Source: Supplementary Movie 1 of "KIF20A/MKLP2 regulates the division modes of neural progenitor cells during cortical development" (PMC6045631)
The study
The authors ask whether the mitotic kinesin KIF20A, which binds the G protein signalling regulator RGS3, has a role in how neural progenitor cells of the embryonic mouse cortex divide and what their daughters become. They reduce or delete KIF20A in cultured cells and in the brain.

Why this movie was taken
It is one of a set following single progenitor cells in culture. Cells were dissociated from E13.5 cortices of Dcx-mRFP reporter mice and infected with lentivirus carrying control shRNA or shRNA against Kif20a. This cell probably carries the control shRNA, going by a figure legend; the movie description does not say. Grey is phase contrast; red is mRFP driven by the doublecortin promoter, which marks cells taking on a neuronal fate. The virus also carries GFP, shown only in a companion movie. Single panel; images every 12 min, within a 48 h recording. No clock or scale bar is visible in the frames supplied.

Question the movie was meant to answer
What does the followed cell do over time, and do it or any cells it produces turn on the red neuronal reporter?

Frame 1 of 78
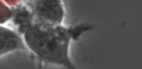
These are embryonic mouse cortical progenitors, taken at a stage (E13.5) when many cells in the intact cortex still divide to expand the pool while others have begun producing neurons. Each division can give two progenitors, one progenitor and one neuron, or two neurons. Known work places KIF20A at the central spindle and midbody, where it helps complete cytokinesis; its binding partner RGS3 dampens G protein signalling, so the study asks whether the division machinery also influences daughter fate. Doublecortin is a microtubule-binding protein of young neurons, so Dcx-driven mRFP reports neuronal commitment, with some delay while the protein accumulates and matures.

The central cell, probably the one followed, is in interphase: it is spread and adherent, has dark bodies inside that are probably nucleoli, and shows neither the rounding nor the condensed chromosomes of mitosis. It extends a short tapered process into open substrate and a second one on its far side, while pressed against a small cluster of neighbours. It has no clear mRFP, consistent with a progenitor that has not committed, whereas cells at the cluster's edge already express the reporter, which shows that neurons are present and the reporter works here. Phase contrast alone cannot tell whether this cell is in G1, S or G2.

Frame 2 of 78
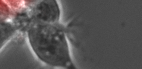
The central cell stays in interphase and remodels its leading edge. In 12 minutes the stout, tapered process over open substrate has given way to a low fan of fine spikes, while the cell body has become narrower and more elongated toward its opposite process. Change this fast suggests actin turnover: the thick protrusion probably flattened or withdrew as filopodia and a thin lamella spread from its base to probe the substrate. The internal dark bodies and bright granules persist without mitotic rounding, so this is motility rather than preparation for division that can be seen here.

The neighbours are moving too. The mRFP-positive cells at the cluster's edge now press further in, and the cell that lay beside the central one has drawn back, opening a gap. The larger reporter area therefore most likely reflects already committed neurons shifting position, since 12 minutes is short for new mRFP to be made and mature. The central cell itself still shows no clear mRFP.

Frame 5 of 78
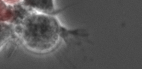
The central cell has entered mitosis. Over 36 minutes it first shortens its long lower process to a spiky stub while still spread, then, within the last 12 minutes, pulls in its margins and becomes a near-sphere with a bright phase rim, as a taller cell would. In other animal cells, this rounding comes from Cdk1-driven loosening of focal adhesions, a contractile actomyosin cortex and raised internal pressure, making room for the spindle. Faint straight lines radiating from the cell are probably retraction fibres, and a forked process still anchors it to the substrate.

The distinct nucleoli have given way to a coarse dark central mass, probably condensed chromosomes; neither a metaphase plate nor separated sets can be resolved, so the stage of mitosis cannot be told from this frame. The cell was therefore probably already in late G2 in frame 2, which I read only as motility.

It enters division without clear mRFP, as expected of a progenitor. The reporter-positive neurons beside it have mainly shifted position.

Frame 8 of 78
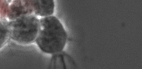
The progenitor has most likely divided: within 12 minutes of the rounded stage, two smaller cells sit side by side across its former position, with a clear boundary between them. Furrow ingression fell between exposures, and a neighbour sliding in is a less likely explanation. Such speed suggests that the rounded mother was already near metaphase or anaphase onset.

The outer daughter first bulges at its far edge, probably a bleb that vents cortical pressure late in cytokinesis, then within about 24 minutes becomes broader and angular and sends several straight processes onto free substrate. This fits re-adhesion and actin regrowth after mitosis. The inner daughter stays compact among neighbours, so their difference in shape may reflect available space rather than fate.

A bright spot persists near their contact, but phase contrast cannot identify it as the midbody, where KIF20A would act, or show whether abscission is complete. Neither daughter has clear mRFP, and it is too soon to judge fate.

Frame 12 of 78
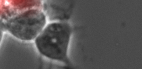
The two presumed daughters are re-entering interphase as adherent, exploratory cells, with no sign of another rounding. Over 48 minutes the outer daughter becomes polygonal and stays next to its sister, while its short processes and ruffles appear and vanish at its free corners between successive exposures. Such turnover suggests that actin protrusions are testing the substrate before any stabilises, so these are not yet neurites. The inner daughter also puts out fine, transient processes where its border is free, which supports the idea that crowding shaped the earlier difference.

The bright spot near their contact has moved inside the outer daughter's outline within 12 minutes and stays there. This makes an intact bridge midbody unlikely. It could be a vacuole or an inherited midbody remnant. Smaller bright bodies later appear near the upper edge, possibly macropinosomes left by ruffling.

The outer daughter remains without clear mRFP. The adjacent neurons' signal strengthens and overlaps the inner daughter's margin, so that signal cannot be assigned to the daughter.

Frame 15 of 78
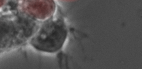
Both presumed daughters stay in interphase, and neither has committed visibly. The outer one keeps probing: within single 12-minute intervals it forms fans and looping arcs at its free corners, probably ruffles and filopodia, and by the end only thinner, straighter strands remain around a rounder body. None persists as a single growing process, so the movie still shows exploration, not neurite growth. The bright body inside the cell shifts toward the sister but persists, which suits a vacuole or remnant carried in the cytoplasm.

The inner daughter's free margin loses its sharp phase rim as a forked process appears beneath it. The cell, or a neighbour crowding in, has probably flattened there, and its border with the cells farther into the cluster is now hard to trace.

A reporter-positive neuron moves along the cluster and wedges between the daughters' upper ends. Its mRFP now follows its own round outline, so the earlier overlap at the inner daughter's margin was most likely this neuron. Neither daughter shows clear mRFP.

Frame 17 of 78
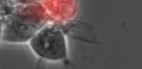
The presumed daughters remain uncommitted interphase cells while a second, more strongly expressing neuron arrives beside them. Its mRFP is only an edge of signal at the cluster's rim until, within the last 12 minutes, the whole cell slides down against the outer daughter's upper side. That is migration rather than new expression, and the dimmer neuron that had wedged between the sisters is now flattened behind it. The different mRFP levels may mean that the brighter cell has expressed the reporter for longer. The haze at the daughter's upper margin is spill-over from this neuron, so it is not evidence of commitment.

The outer daughter raises a thick ruffle at its upper free corner, which 12 minutes later has given way to a thin fan with one long, straight rib, though the neuron could own part of the fan. Its lower strands shrink to a knob and a fine thread, so actin probing continues without a stable neurite. More bright granules gather near its upper edge, possibly endocytic vesicles. The inner daughter's free margin is sharp again, so its earlier blurring was temporary.

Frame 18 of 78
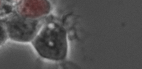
The strongly expressing neuron has most likely crawled back out of view within 12 minutes, so its contact with the outer daughter was brief. The reporter-positive cell that remains is dim and round again, and is probably the neuron that had been flattened behind it. A stable protein like mRFP would not fade this fast, so exchange of positions explains the drop in signal better than lost expression. With the bright neuron gone, the outer daughter's upper margin shows no mRFP, which supports the spill-over reading; the inner daughter has none either.

The outer daughter's free-side fan outlasts the neuron, so it most likely belongs to the daughter. Its long rib has collapsed into curled ruffles beside a small bright body, while a new thin fan spreads from the lower edge. The cell is still shifting its actin protrusions rather than stabilising a neurite. The upper granules have given way to one large, round, bright body, possibly macropinosomes that fused; the older central spot persists.

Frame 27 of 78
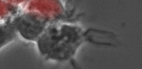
The outer daughter now concentrates its protrusion at one free corner, facing open substrate. Over about 108 minutes, its scattered ruffles give way to loops, then fine strands, and finally two thick parallel lines, which may be separate processes or the folded edges of one thin lamella. The site persists while its shape keeps changing, so the cell seems to be polarising its actin activity without yet stabilising a neurite. Its body ends broader and more irregular, probably flatter, with no sign of mitotic rounding.

Bright bodies in this cell multiply, regroup and vanish, including a large one near its lower edge that is gone 24 minutes later. This fits dynamic vacuoles or macropinosomes, and weakens my suggestion that the central spot was a midbody remnant.

The adjacent neuron stays in place as its mRFP rises gradually, so it is probably accumulating reporter, though crowding or thickness may contribute. It overlaps the inner daughter's upper margin, but neither daughter shows clear mRFP of its own.

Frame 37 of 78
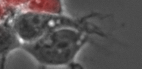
The inner daughter breaks out of its confined position and polarises. Within the first 24 to 36 minutes, its granular cytoplasm appears to push between its sister and the neuron. By about 60 minutes it forms a continuous tapered extension that reaches the free corner and is kept for most of the interval. Its tip still cycles through spikes, fans and folds, like a growth cone or an exploratory lamella, so a more stable base now carries a restless actin edge. This could be an early neurite or a leading process for migration, and bright vesicles shift along it. Protrusions at this corner, which I assigned to the outer daughter alone, now probably come from both sisters, and some earlier ones may have too.

The outer daughter polarises toward the same open substrate, but only in bouts. About 48 minutes in, and again at about 96 to 108 minutes, its cytoplasm draws out into a taper that carries bright vesicles and a long fine tip; each taper is lost within the next 12 minutes. Between bouts the cell is smooth and broad, with a sharp edge against its sister. Neither cell rounds for mitosis.

The neuron keeps its mRFP but no longer overlaps the inner daughter, which shows none, supporting the overlap reading. Polarisation is therefore visible in both sisters before any detectable reporter.

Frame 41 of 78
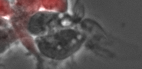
A weakly mRFP-positive cell, probably one of the cluster's neurons, threads behind the inner daughter. Its signal first appears faintly along that daughter's rear, then within 12 minutes fills a tapered process that reaches the free substrate below the cluster. The reporter is confined to the newcomer, ending at the inner daughter's smooth rear edge, so this is arrival rather than new expression in either sister. Migrating young neurons commonly send such a leading process ahead of the cell body.

As the newcomer squeezes in, the inner daughter's body shifts toward its free corner. Its extension first thins to one long tip, then splays into spikes and finally broad, curved folds, some possibly its sister's. The axis of polarity holds, but the taper I described does not, which weakens the early-neurite reading. Its bright vesicles gather at the extension's base, one now larger, perhaps by fusion.

The outer daughter loses its drawn-out lower corners and rounds its lower margin, probably through changed adhesion; it shows no mitotic sphere.

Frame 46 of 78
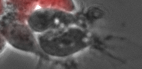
The mRFP-positive newcomer tries a route behind the sisters and then backs out. Over the first 36 minutes its process swells below a narrow neck and reaches farther along the outer daughter's lower side, as if cytoplasm, perhaps with the nucleus, were squeezing through the gap. In the next 24 minutes the swelling shrinks and draws back up along the inner daughter's rear. A different, much dimmer neighbour fills the space by the end. Its mRFP was undetectable earlier in the movie and is now just visible, so this cell has probably begun to express the reporter, though some crossover from its strong GFP cannot be excluded. The brighter reporter leaves with the neuron, which confirms that the signal was never the daughter's own.

The outer daughter polarises again. Its body tapers toward the free corner and sends out a long process, which within 24 minutes gives way to shorter, branched spikes from the same base. Its bright vesicles end up clustered there, perhaps through transport along microtubules oriented to that pole. The inner daughter's protrusion has shrunk to a curled ruffle above, so the sisters' edges now look separable. Both have a preferred side but no stable neurite, and neither shows clear mRFP.

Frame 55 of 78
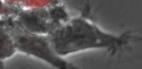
The outer daughter turns its preferred side into a thick leading extension. Over the first hour its short spikes give way to a broadening taper that keeps the same direction, and by the end a smooth-sided cytoplasmic shaft carries a spiky, growth-cone-like tip. The direction has lasted through several exposures while the tip keeps changing. Microtubules may have entered the base behind the dynamic actin, but nothing here reports them. It could be a leading process or an early neurite; shape alone cannot decide.

The inner daughter also elongates alongside, with fans and spikes at its tip, but within the last 24 minutes its front withdraws toward the cluster and its sister bulges into the freed space. Its polarity is thus still reversible.

The dim mRFP-positive neighbour slides behind the outer daughter and thickens the process it sends below, repeating the earlier route. Neither daughter shows clear mRFP about 10 hours after division, so polarisation still precedes any detectable Dcx reporter.

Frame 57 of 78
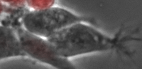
The outer daughter keeps its polarity but rebuilds its leading extension. Within 12 minutes the thick shaft loses its smooth outline, the cell body rounds up behind it, and a diffuse, spiky front spreads ahead. In the next 12 minutes the front gathers into a short taper ending in a dark node, from which several long, thin, branched processes radiate. This fits contraction at the base with filopodia or actin ribs fanning from a growth-cone-like tip. The quick loss of the shaft shows that it had no lasting support. Bright vesicles collect where the extension meets the body and remain in the taper, probably vacuoles carried toward the active pole. Dark, nucleolus-like bodies persist in interphase.

The inner daughter recovers from its withdrawal, becoming a smooth spindle whose tapered end lies along its sister, and its bright vacuoles become less prominent.

The dim mRFP-positive neuron advances behind both sisters. The reporter stays within its outline; neither daughter shows clear mRFP.

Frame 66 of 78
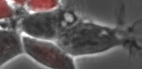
The sisters' shapes diverge: the outer daughter holds its polarity while the inner one loses its leading taper. Over about 108 minutes, the outer daughter keeps a spindle-shaped body and a thick tapered base, while its tip cycles through dark nodes, curled ruffles and fine strands. This persistence, unlike the earlier collapse of its shaft, suggests that adhesion and perhaps microtubules now support the base behind a dynamic actin edge. A leading process and an early neurite remain equally possible.

The inner daughter's extension shortens to a dark knob early on, briefly puts fine spikes along its sister, then ends as a blunt front. Bright vesicles there change number and size, and two large ones dominate in the last 12 minutes, perhaps swollen or fused macropinosomes. Its smooth, dark nuclear region lies behind them, and neither cell rounds for mitosis.

The dim mRFP-positive neuron moves farther along behind them as a spindle with sharp borders. About 12 hours after division, neither daughter shows clear mRFP, so their different shapes are not yet evidence of different fates.

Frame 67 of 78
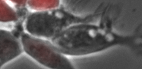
The inner daughter repolarises within a single 12-minute interval, so the divergence in shape I noted last was temporary. Its blunt front again draws out into a thin taper running over its sister toward open substrate. Its rear becomes smoothly rounded and shifts slightly away from the cluster, as if the cell were pulling forward. Its large vacuoles have shrunk and moved to its upper margin.

The outer daughter also smooths into a spindle, and the dark, folded node at its tip gives way to a continuous shaft that carries a bright vesicle far along it. Several enlarged vacuoles gather at the shaft's base, perhaps by macropinosome fusion or transport toward the active pole. Dark folds and fine ribs fan out above this base, probably actin ruffles, but either sister could own them.

The dim mRFP-positive neuron lengthens behind them, keeping its reporter within its own border. Neither daughter shows clear mRFP, so both are polarised without visible evidence of neuronal commitment.

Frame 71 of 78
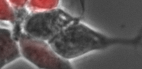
The outer daughter consolidates a single, slender process while its sister loses the taper it had just regained. Dark folds and fine spikes first crowd the base of the outer daughter's extension, then clear. Over the last 24 minutes a narrow, smooth-sided shaft emerges, running well ahead of a fuller, teardrop-shaped body. This suggests that protrusion is now restricted to the far end, with a microtubule-supported shaft probably behind it. A young neuron's leading process or neurite would look like this, but so can a progenitor's process. Its large bright vacuoles shrink and nearly disappear, perhaps by emptying or fusing with the membrane.

The inner daughter rounds its front within 12 minutes, so my "repolarised" reading described only a brief state. It later points again toward a dark knob from which a fine strand rises. The fan above probably belongs to this cell, since the outer daughter's upper edge is now smooth.

About 13 hours after division, neither daughter shows clear mRFP; the reporter remains in neighbouring neurons.

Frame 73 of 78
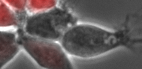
The outer daughter becomes compact and draws its body toward its leading process, away from the sister and cluster. Its front fills out first, as cytoplasm advances into the base of the shaft. In the next 12 minutes its rear rounds up and draws forward by roughly a quarter of the body's length, leaving a smooth, egg-shaped body. Front advance followed by rear release is how migrating young neurons and motile progenitors move. A spread cell loosening its adhesions before mitosis would also smooth and round up in this way. Two exposures cannot separate these, and the nucleus is not clearly resolved.

The shaft first gains side spikes, then a dark, spiky node forms at its base with a thin process continuing beyond, so protrusion is not restricted to the far end, as I suggested last time. Ring-like vacuoles gather just behind this node.

The inner daughter stays in the cluster with a blunt, granular front; its fine upward strand is gone. Neither daughter shows clear mRFP, so this change of shape brings no evidence of a neuronal fate.

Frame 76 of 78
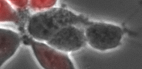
The outer daughter divides, which shows it was a cycling progenitor, not a young neuron. It first withdraws its tapered base, leaving thin strands, probably retraction fibres. It then becomes a near-sphere with a bright phase rim and a dark central mass, probably condensed chromosomes. Within the next 12 minutes two similar-sized cells lie along the former polarity axis, so anaphase and furrowing fell between exposures. In other cells, retraction fibres help orient the spindle. Abscission, where KIF20A would act, cannot be judged.

This second division comes about 14 hours after the first. That is well short of the 26–29 hours given for intermediate progenitors in the intact cortex at E14.5 (PMC6744691), so the cell may belong to a faster-cycling class, though culture can change the pace. The compaction seen over the previous 24 minutes was therefore probably early mitotic rounding, and the slender shaft was a progenitor's process.

The outer new cell already extends a short process where its mother's stood. The inner daughter stays in interphase and stretches over the pair. A trace of reporter signal in the rounded mother vanishes afterward, so it probably reflects cell thickness; no member of the lineage shows clear mRFP.

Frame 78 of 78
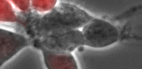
The two new cells return to interphase form within 24 minutes, much as their mother did after the first division. The outer one first puts out a ragged, ruffled front, then becomes egg-shaped as long, dark, branched strands diverge across free substrate, probably folded edges or ribs of a thin lamella. Its sister loses its bright rim and flattens back toward the cluster, while small dark knobs at its lower edge may be blebs or ruffles. The bright spot where three cells meet is probably a gap between them, so abscission still cannot be judged.

The inner daughter of the first division pulls its front off the outer new cell and remains undivided. It could be cycling more slowly or have left the cycle. The dim neuron draws downward, away from the pair, as the new inner cell spreads into the space it leaves; its reporter moves with it and has not faded.

The followed cell thus gave two rounds of division without clear mRFP in any descendant. Because the reporter lags commitment, the final fates stay open.

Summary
Progenitors from the E13.5 cortex cycle, and their daughters either divide again or leave the cycle and switch on doublecortin, which Dcx-mRFP reports with a lag. The followed cell began in interphase, rounded by about 0.8 h (frame 5), and had most likely divided by 1.0 h (frame 6). Both presumed daughters re-adhered and probed the substrate with transient actin protrusions. From about 6 h (frames 31–37) both polarised toward open substrate, the inner one more steadily and the outer one in bouts. Their processes repeatedly collapsed and re-formed, so my early-neurite readings were tentative at best. By 14 h (frame 71) the outer daughter carried a slender shaft, but it then became compact, rounded and divided by about 15 h (frame 76), so it was a cycling progenitor. At 15.4 h (frame 78) its two daughters had returned to interphase form, while the inner daughter remained undivided. Neighbouring mRFP-positive cells crawled among these cells throughout, and one of them became detectably mRFP-positive only from about 8 h.

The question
The followed cell most likely divides, and one daughter divides again about 14 h later, giving three cells in view. None shows clear mRFP of its own, although neighbouring neurons show that the reporter works. Frames 5–6 show the first division, frames 73–76 the second, and frame 78 the reporter-negative cells. Signal over the daughters (frames 12, 17, 41) came from neighbours.

The movie answers much of the question. It shows that one daughter stayed a progenitor. In the study's companion movies of neuron-producing divisions, mRFP becomes visible in a daughter about 6 h after division, and in a slower sister after about 10–11 h. The inner daughter here is still dark at over 14 h, which argues against early neuronal commitment and agrees with the file description, which calls this a progenitor–progenitor division. Even so, 15.4 h of a 48 h recording leaves final fates open. Furrowing fell between exposures. Crowding makes the inner daughter's identity less than certain, although the companion GFP movie shows similar weak GFP in both daughters, far below the brightest neighbours. One probable control cell says nothing about KIF20A's effect.

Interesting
First, only the outer presumed sister divided within about 14 h. The inner one may cycle more slowly or have left the cycle. In the companion progenitor–neuron movie the progenitor daughter takes about 16 h to divide again, so the inner daughter may simply not have had time. The difference is visible, but its meaning is uncertain. A FUCCI reporter, a nuclear lineage label and later Dcx and Ki67 staining would decide.

Second, the outer daughter carried a neuron-like shaft only about 1 h before dividing, so shape poorly predicts fate here. Its division then followed its long axis, and the outer new cell extended a process where its mother's had stood (frames 76–78). Retraction fibres or retained adhesions may transmit polarity through mitosis. I am moderately confident of the alignment, less of the cause. Imaging many divisions with tubulin and adhesion markers, on micropatterns or after cutting fibres, would test this.

Third, both sisters repeatedly formed large phase-bright vacuoles, often near the active pole (frames 41, 66). They may be macropinosomes supplying nutrients or recycling membrane. Their turnover is clear, but their identity is not. Fluorescent dextran uptake and macropinocytosis inhibitors would test both.

